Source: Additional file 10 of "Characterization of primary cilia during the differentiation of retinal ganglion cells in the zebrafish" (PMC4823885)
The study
The authors describe primary cilia in the developing zebrafish retina in live and fixed embryos, and use morpholinos (MOs) against elipsa and ift88, two genes needed to build and maintain cilia, to test what cilia do there.

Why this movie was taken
It is one of a set of blastomere transplantations. Cells from an un-injected atoh7:gap-GFP donor (green) were placed at blastula stage into an atoh7:gap-RFP host (magenta) injected with elipsa-SP/ift88-SP MOs (6 ng each). Both reporters label cell membranes and are driven by atoh7, which is active in progenitors during their last cell cycle and in retinal ganglion cell neuroblasts; cells not expressing atoh7 are dark. Single merged view of the living, anaesthetised embryo's retina; apical (top) and basal (bottom) are labelled in the first frame. Each frame is a 3D projection of a confocal stack (about 1 µm steps), taken every 10 or 15 min from around 30 hours post-fertilization. Clock in hrs:min, 00:00 to 11:30. No scale bar.

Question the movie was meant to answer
How do untreated donor cells and MO-treated host cells each behave over time when they share the same retina?

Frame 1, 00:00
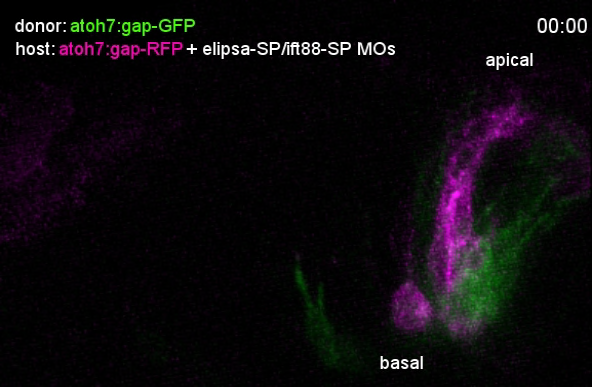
The neural retina at this stage is a pseudostratified neuroepithelium, whose progenitors span from the apical surface to the basal surface and normally divide apically. In wild-type zebrafish, atoh7 switches on in progenitors before their last division. Daughters that become retinal ganglion cells move their somata basally while still holding an apical process, and the axon extends from the basal side of the cell at about the time that process detaches (PMC3087191). The primary cilium normally sits at the apical end of these cells. The elipsa/ift88 morpholinos should impair ciliogenesis in the host but not in the donor, so the mosaic can help separate cell-autonomous effects from those of the surrounding tissue. Cilia are unlabelled here, so their loss has to be assumed.

Differentiation appears to be just beginning, as only a small cluster and a few scattered cells express atoh7 strongly and most of the retina is dark. Host cells carrying gap-RFP already form long, polarized profiles from the apical side almost to the basal surface, and one rounded host soma lies basally with a faint process above it, probably an early ganglion cell neuroblast. Donor cells carrying gap-GFP crowd the basal side beside them, sending slender processes apically; another donor cell lies apart. Both populations therefore express atoh7 and reach basal positions, but no axon can be identified yet.

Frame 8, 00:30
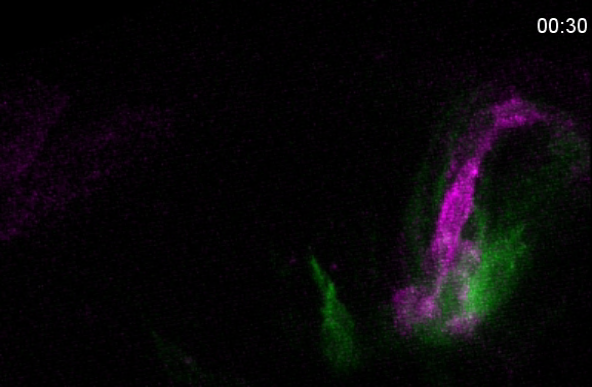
Cells of both genotypes are remodelling along the apicobasal axis, with atoh7-driven differentiation continuing. The bright host profile, diffuse along its length at the start, now resolves into a spindle-shaped soma at mid-depth, with a narrow neck to a broad apical end and a thin process reaching basally. This host cell has therefore kept its polarity and its apical contact despite the morpholinos. Its soma shows no clear net movement, so it could be an atoh7-positive progenitor before its last division or a neuroblast early in translocation.

The basal host soma changes from round to irregular and lobed beside that process, perhaps by extending protrusions, though overlap in the projection could contribute. The lone donor cell gathers into a compact basal soma with one main apical process, and its gap-GFP brightens, probably as reporter accumulates. In the donor cluster the long apical processes have faded; retraction or drift out of the stack could explain this. No division or axon is evident.

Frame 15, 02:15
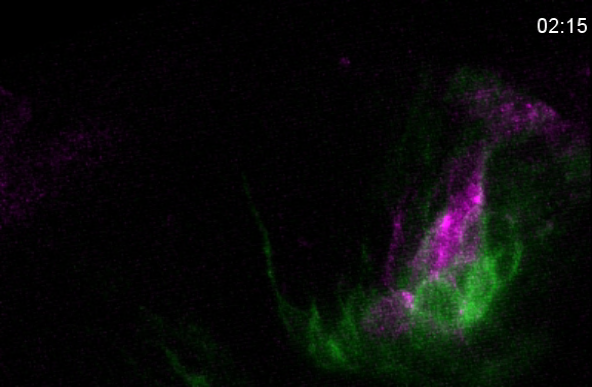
Differentiation is spreading through the basal retina as more donor cells switch on atoh7. The lone donor soma now has several gap-GFP neighbours, most with short, tapering apical processes and one with a long, thin process still reaching far apically. These look like ganglion cell neuroblasts at different stages of losing apical attachment, though fading or drift could mimic retraction. A faint, round donor profile near the apical surface around 01:00 may be a cell rounding for division, but no daughters can be followed.

In the host, the spindle-shaped soma widens and shifts slightly basally while keeping a thin apical connection, which favours slow translocation over a stationary progenitor. The basal host soma becomes compact and round by 01:15, so its earlier lobes were transient or partly a neighbour's overlapping process. A thin gap-RFP process rises apically above it at 01:00 and is clear at 02:00–02:15; this is probably its own apical process, still held as in a normal young neuroblast despite the morpholinos. Both genotypes are thus organising basally side by side, without an identifiable axon.

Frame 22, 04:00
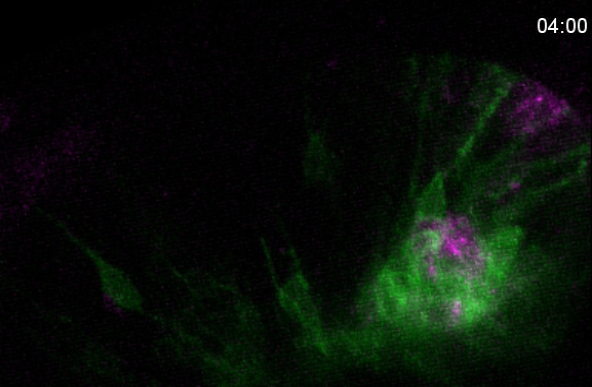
Ganglion cell neuroblasts of both genotypes are withdrawing from the apical side, a step that normally follows basal translocation. In the host, the spindle-shaped profile keeps its apical neck at 02:30, loses most of it by about 03:15, then becomes a compact soma capping the donor cluster. This fits a neuroblast detaching despite the morpholinos, though several overlapping cells could contribute. Its gap-RFP puncta may be internalised process membrane; early degeneration is less likely but possible. The thin host process above the more basal host soma is long at 02:30, faint and thin at 03:00, and only a short remnant by 03:30, so a second host neuroblast is probably withdrawing too. That soma is itself reduced to spots among donor cells, perhaps through overlap or drift, and fading could mimic part of the retraction.

The donor's long apical process shortens steadily, its tip moving basally while staying bright, which favours true retraction over fading. A donor process beside the main cluster also shortens after its tip swells.

Other donor cells are at earlier stages: one above the host soma still reaches far apically, and separate spindle-shaped cells, including one in the outer retina from 03:30–03:45, progressively brighten as atoh7-driven reporter accumulates. No axon is clearly identifiable.

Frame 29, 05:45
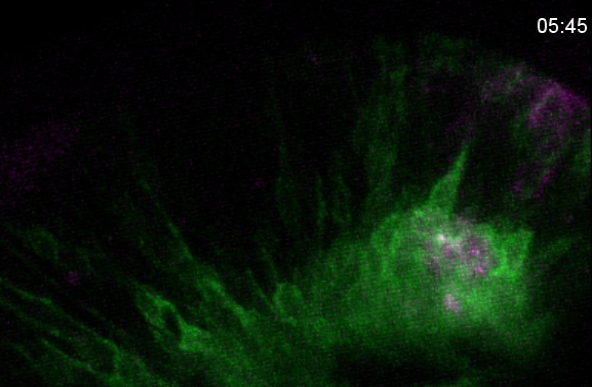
The atoh7 wave is recruiting more of the retina: many new donor neuroblasts now form an almost continuous basal band away from the original cluster, several still with long apical processes. One donor soma in the outer retina at 04:00 descends steadily with apical processes trailing behind it and reaches the band by about 05:15, the clearest basal translocation so far. Apical withdrawal proceeds alongside: the long donor process that had been shortening is reduced to bead-like fragments by 04:15. The donor cell above the host soma keeps its apical process until about 05:00, its soma elongating along it. Between 05:15 and 05:45 the process shortens to a bright conical stub, consistent with quick detachment and retraction rather than fading.

By 04:30 the host's compact gap-RFP mass resolves into two adjoining round profiles, one mixed with gap-GFP. Overlapping neighbours explain this better than division, so the earlier reading of one detached cell is less secure. By 05:45 the host signal is more punctate among donor membranes, which could mean burial, membrane turnover or degeneration. Near the apical surface, other host cells take on elongated outlines extending basally, probably a later cohort activating atoh7. Host differentiation thus continues despite the morpholinos. No axon can be identified with confidence.

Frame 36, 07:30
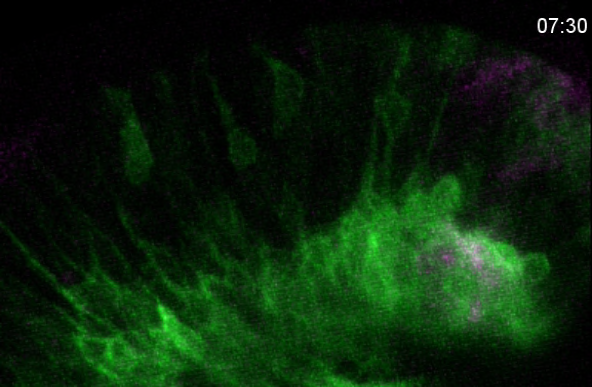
The atoh7 wave now reaches cells across the outer retina. Donor cells with gap-GFP-outlined somata on slender apical processes, barely detectable at 06:00, brighten from 06:45. One soma moves steadily toward the apical surface between about 06:15 and 07:30. This direction fits interkinetic migration of an atoh7-positive progenitor toward its last division, though no mitosis is seen. Two neighbours show little net displacement and may be progenitors or young neuroblasts.

In the basal cluster, the donor's conical stub shortens after 06:15 and rounds into a smooth dome by 07:30, as expected for a neuroblast finishing apical withdrawal. Other donor cells still keep long processes, so detachment is staggered.

Among apical host cells, a rounded gap-RFP soma lies deeper at 07:00–07:15 but is only a diffuse streak at 07:30; translocation, shape change or drift could explain this. Host signal persists within the basal cluster, making rapid degeneration less likely. A bright gap-GFP patch at the basal limit of the imaged area appears around 06:30 and has largely dimmed by 07:30, with no fibre resolved, so it is weak evidence for axons.

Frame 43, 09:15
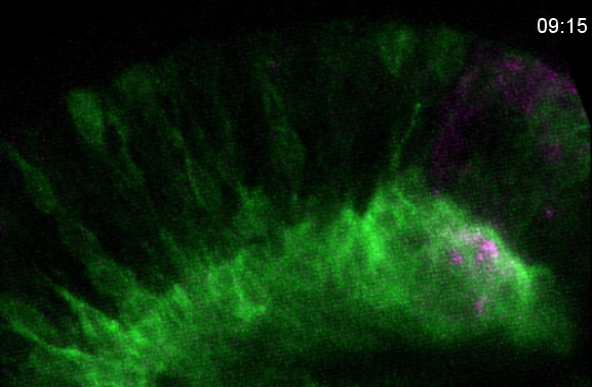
Donor cells are now moving in opposite directions through the outer retina, so atoh7 reporter is probably marking both progenitors and young neuroblasts. Two somata on slender apical processes climb and shorten into compact profiles against the apical surface by about 09:00, one of them briefly two-lobed at 08:15–08:30. This fits interkinetic migration toward a final mitosis, although neither a division nor daughters can be resolved. Between them, a soma trailing a thin apical process travels basally from 07:45 and joins the edge of the neuroblast layer by about 09:00, and a second follows the same course. The soma that climbed earlier is close to the apical surface at 07:45–08:00, but by 08:45 a soma in the same column lies deeper again with an apical process above it. It could be a daughter of an unseen division, the same cell turning back, or a neighbour.

Older donor neuroblasts in the cluster finish settling, as the dome flattens into its outline by 09:00. One thin process with a swollen tip projects apically from the cluster.

Host gap-RFP within the cluster persists as sharper puncta. Settled control-morpholino ganglion cells also become punctate in a companion transplant, so this alone is not a sign of degeneration. Apical host cells stay labelled, with faint outlines reaching basally by 09:15, but no individual host soma can be followed into the cluster.

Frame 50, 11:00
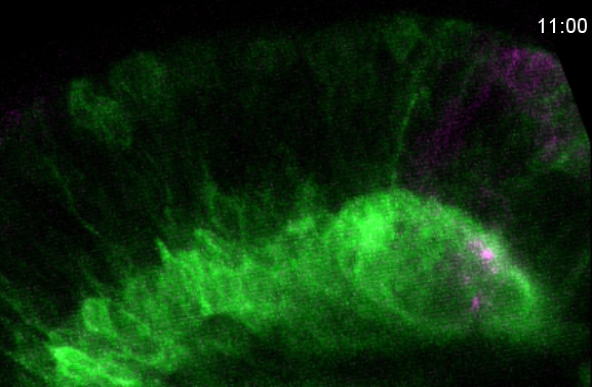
Donor neuroblasts are emptying out of the outer retina into a thickening, brighter ganglion cell layer. A spindle-shaped donor soma still at mid-depth at 09:30 descends in about 30 minutes, and by 10:00 only its tapering apical end projects from the layer. Nearby, one donor process spans most of the outer retina at 10:15, loses much of its length by 10:30 and is a short cone by 11:00. This fast detachment and retraction resembles that of the earlier conical stub.

Donor somata at the apical surface remain there. By 10:30 one site resolves into two adjoining profiles, perhaps daughters of a terminal division or overlapping neighbours. The process with a swollen tip above the cluster has barely shortened in nearly two hours. Its lower end is clear of the cluster at 10:30 and meets it again by 11:00, while faint signal runs from its upper end toward an apical cell at 10:45–11:00; it may therefore be a basal process from that cell.

A host profile sharpens into an elongated streak reaching mid-depth, so host cells still elongate apicobasally, while the basal gap-RFP puncta become fewer, through turnover, burial or degeneration. Curved gap-GFP lines edge the rounded cluster, but cannot be identified as axons.

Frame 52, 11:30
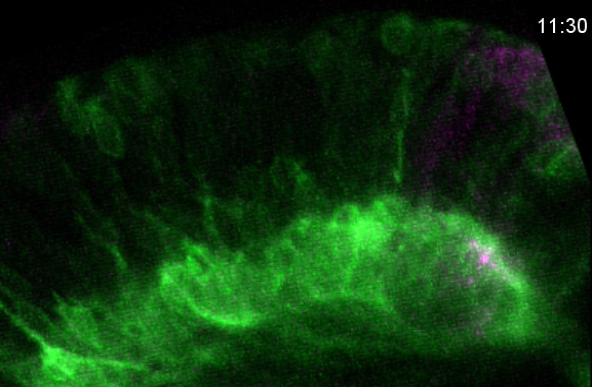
Donor cells are still at both ends of the differentiation sequence as the movie closes. At the apical surface, one donor cell that was tapered at 11:00 is round by 11:15 and a clear ring at 11:30. It may be rounding for a terminal mitosis, but the same cell was already round around 10:30–10:45 before tapering, so its shape fluctuates and no division is seen. The long thin process lies beneath it. Its lower end meets the cluster at 11:15 but ends short of it in a small swelling at 11:30; the same gap opened and closed earlier, so this could be tissue shift, and whether it is this cell's basal process or a neuroblast's apical process stays open.

Basally, a bright donor soma at the layer's far end, with an apical process, carries a fine process along the basal side at both 11:15 and 11:30. This is the best candidate axon so far, and in a companion transplant of the same design a donor neuroblast extends a similar long basal process. No growth cone is resolved here.

Host cells keep an elongated apical streak, while one basal gap-RFP spot fades. Both genotypes thus polarise and express atoh7. Host neuroblasts appear capable of basal placement despite the morpholinos, but their later fate and axon growth remain unresolved.

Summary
Retinal progenitors switch on atoh7 around their last division. Ganglion cell neuroblasts then settle basally, withdraw an apical process and, at about the same time, normally extend a basal axon (PMC3087191). At 00:00 only a few cells of both genotypes expressed the reporters, and elongated host cells and a basal host soma lay beside a donor cluster. From 02:15 to 04:00 donor neuroblasts multiplied basally, the spindle-shaped host profile lost its apical neck and a thin host process above the basal host soma shrank, although overlapping cells make their fates uncertain. Between 04:00 and 05:15 a donor soma moved from the outer retina into the basal band, which was almost continuous by 05:45, while host signal in the cluster had become punctate and new host outlines appeared apically. Between 06:15 and 09:15 donor somata moved in both directions, some toward the apical surface and others into the basal layer. Donor processes retracted in a staggered way, including between 05:00 and 05:45 and between 10:15 and 11:00. By 11:30 the donor ganglion cell layer was dense, and one fine basal process, present at 11:15 and 11:30, was the best, unproven, axon candidate.

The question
The movie answers it partly. Untreated donor cells express atoh7, settle basally, retract apical processes and build a continuous layer (02:15, 05:45, 09:15, 11:30). Some host cells also express atoh7, polarise and occupy basal positions (00:00, 02:15), and one or two probably detach by 04:00. The morpholinos therefore do not abolish these early steps. Visible basal host cells remain few and later persist mainly as gap-RFP puncta, while a later host cohort stays elongated near the apical side without visibly joining the layer (05:45–11:30). This could mean delayed or reduced host differentiation, but it is weak evidence. In a companion transplant of the same design, host signal stays strong in the basal cluster to the end, and in a control-morpholino transplant some gap-RFP cells also remain near the apical surface. The donor-to-host ratio is unknown, reporters may differ in brightness, cilia are unlabelled, and this movie has no control-morpholino host.

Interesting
First, host gap-RFP inside the donor cluster changes from outlined somata to persistent, then fewer, puncta (02:15, 05:45, 09:15, 11:30). Settled control-morpholino ganglion cells carrying gap-RFP undergo a similar change over several hours, so internalised reporter membrane in maturing cells is the simplest explanation; dying host cells or debris taken up by neighbours remain possible. Annexin V, lysosomal markers and single-cell host labelling would separate these.

Second, donor somata that climb have different outcomes. Some stay compact at the apical surface (09:15, 11:30), and one alternates between round and tapered above a long, thin process. Elsewhere a soma climbs until 07:45–08:00, and from 08:45 a soma in the same column descends into the layer by 10:00. This could be a terminal division with a ganglion cell daughter, a cell turning back, or two neighbours; those that stay may be progenitors or daughters with a non-ganglion fate such as photoreceptor. No mitosis is resolved, so confidence is low. Histone reporters, shorter intervals and longer lineage tracing would test this.

Third, donor apical processes withdraw at different speeds: one receded over about two hours (02:15–04:15), whereas two collapsed to stubs within about 45 minutes (05:00–05:45, 10:15–11:00). Rapid collapse suggests a detachment trigger, and slow withdrawal a more gradual release. Confidence is moderate, since drift can mimic shortening. Imaging junction, cilium and myosin reporters, with local laser cutting, would test whether release or contraction drives it.

